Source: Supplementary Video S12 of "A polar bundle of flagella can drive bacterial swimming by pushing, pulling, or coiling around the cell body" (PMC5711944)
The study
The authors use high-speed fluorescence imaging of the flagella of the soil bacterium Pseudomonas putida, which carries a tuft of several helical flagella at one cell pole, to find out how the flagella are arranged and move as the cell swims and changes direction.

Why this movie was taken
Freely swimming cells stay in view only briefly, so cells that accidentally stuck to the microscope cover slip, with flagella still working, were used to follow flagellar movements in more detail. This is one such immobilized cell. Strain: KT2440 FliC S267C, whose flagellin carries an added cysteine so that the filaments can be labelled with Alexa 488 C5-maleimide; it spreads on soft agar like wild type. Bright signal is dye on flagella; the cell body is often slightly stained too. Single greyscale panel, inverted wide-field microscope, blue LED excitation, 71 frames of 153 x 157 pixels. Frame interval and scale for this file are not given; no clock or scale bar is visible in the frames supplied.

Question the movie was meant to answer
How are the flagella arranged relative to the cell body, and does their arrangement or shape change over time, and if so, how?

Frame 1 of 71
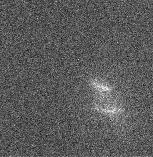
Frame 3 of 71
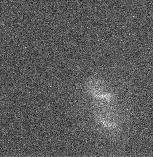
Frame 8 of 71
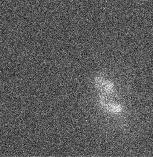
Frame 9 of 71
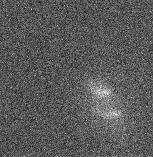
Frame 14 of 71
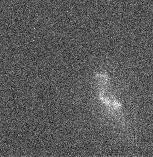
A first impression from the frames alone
Wave direction goes outward, inward, then outward again: possibly one motor reversal followed by a handedness flip. Seen: crests run away from the arch end in 1-22, and bright turns step toward it in about 25-34. In 47-51 bends appear to move from the arch toward the free end, though coarsely sampled. Established: wave direction depends on both rotation sense and helix handedness. Inference: one reversal acting on an unchanged coil would turn the wave inward. A later switch of the filaments to the opposite handedness, with no further reversal, would turn it outward again. That would place the shape switch in the blurred interval between about 34 and 47, after the motor event. Two motor reversals would give the same sequence, and the last outward phase may be aliased.

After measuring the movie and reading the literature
One motor reversal explains apparent wave-direction changes
Flagellar waves on this stuck bacterium seem to run outward, inward, then outward again, but a slower recording shows the same sequence with no change of helix handedness, because a tuft folded back over the cell swaps what "outward" means when it unfolds, so one motor reversal is enough.

The first reader saw flagellar waves on a stuck Pseudomonas putida cell run outward, inward and outward again, and proposed one motor reversal followed by a flip in helix handedness. The reversal holds up. The flip is not needed.

What cannot be settled in this movie comes first. Once the bundle is free its bends repeat about every two frames, so outward and inward motion look alike. A handedness test on the free bundle was inconclusive (5 of 7 and 7 of 12 frames). A weak outward drift in frames 34-43 has no firm explanation.

The first two phases are real. Wrapped crests run away from the arch end at 0.12 cycles/frame, stall near frames 20-24, and one crest runs back in frames 26-33, beside a growing loop.

Video S13 supplies the missing control in one event. There the bundle stays coiled and turns slowly enough to follow. In the microscope frame its crests go one way when wrapped or pulling, and the other way while uncoiling or pushing. Along the filament this reads outward, inward, outward. Crest tilt, measured from the local axis, keeps one sign in 40 of 40 wrapped, 121 of 121 push and 48 of 54 pull frames, and mirrored images reverse it. So the sequence occurred without a visible handedness change, provided the same side of the helix stayed in focus.

The geometry is simple. For a left-handed helix turning counterclockwise, waves run toward the base if the coil turns rigidly around the body, and toward the tip once it is stretched out. Rigid turning is inferred. S13 supports it, since wave direction from base to tip differs between pulling and wrapped, both clockwise in the paper's account.

How far does this reach? The three stuck-cell movies are probably one cell, judging by position and axis. A second, free cell (S11) has the expected outward wave while wrapped, but its pushing phase was not measured. The full sequence therefore rests on one sampled event.

The source paper already gives the mechanism. It describes unwrapping by a change in rotation direction, left-handed forms in all modes, and marks a single reversal in Fig S3, made from this movie. A later simulation with an always left-handed filament gives the three modes. What is left is a small clarification: folding back swaps the apparent wave direction. The finding is ordinary and already explained.

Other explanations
1. One reversal plus handedness flip (first reader). For: S12's extended handedness is unmeasured, and if a wrapped filament rolled about its own curved axis this would fit. Against: S13 shows the same sequence with one crest-tilt sign throughout; the paper calls both coiled and normal forms left-handed. About 0.04.
2. Two motor reversals between frames 22 and 47. For: the weak outward drift in frames 34-43. Against: Fig S3 marks CCW from just before panel B on; S13's uncoiling runs into push with no second reversal seen. About 0.04.
3. Phase 2 is filament drawn into the growing loop rather than a turning wave. The two occur together and cannot be separated with one crest; it may contribute, and still follows the same reversal.
4. Sampling artefact: accounts for the unreadable direction in phase 3, not for phases 1 and 2, which are well sampled.

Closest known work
PMC5711944 (source, opened) is nearest: same movie, one reversal, constant left-handedness. Left over: only the explicit statement, with measurements, that wave direction from base to tip swaps because of fold-back.
PMC9021275 (opened, passages): simulated polar cell with an always left-handed filament that pushes, pulls and wraps; a pause helps CW wrapped cells reach CCW push, resembling the stall at frames 20-24. Differs: simulation.
PMC6158295 (opened, passages): Helicobacter suis; treats rigid turning and rolling of a wrapped bundle separately and leaves its handedness open. Differs: species and bipolar tufts.
PMC9765564 (opened, keyword passages only): P. putida stators and the three modes; the searched terms returned only reference-list text, so no comparison is claimed.
PMC9374775 (opened): scale-bar correction.

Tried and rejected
Crest tilt as handedness in S12's extended bundle: inconclusive, 5 of 7 and 7 of 12 frames of one sign. Earlier tilts against the image horizontal (21, 43, -25 degrees) ignored the turning axis and were replaced by tilts against the local axis. In S13 pull, 6 of 54 frames have the opposite sign. Path tracing in frames 45-47 failed. Raw lag-1 correlation of the bends looked outward but contained the static arch; detrended spectra put it at the sampling limit. S11 after unwrapping was not measured: only every second frame was kept and the bundle leaves the tracked region. Independence of the three stuck-cell movies could not be shown: while wrapped, x positions are 106-107 px, axes 66-70 degrees and widths 6.7-6.8 px in S10, S12 and S13.

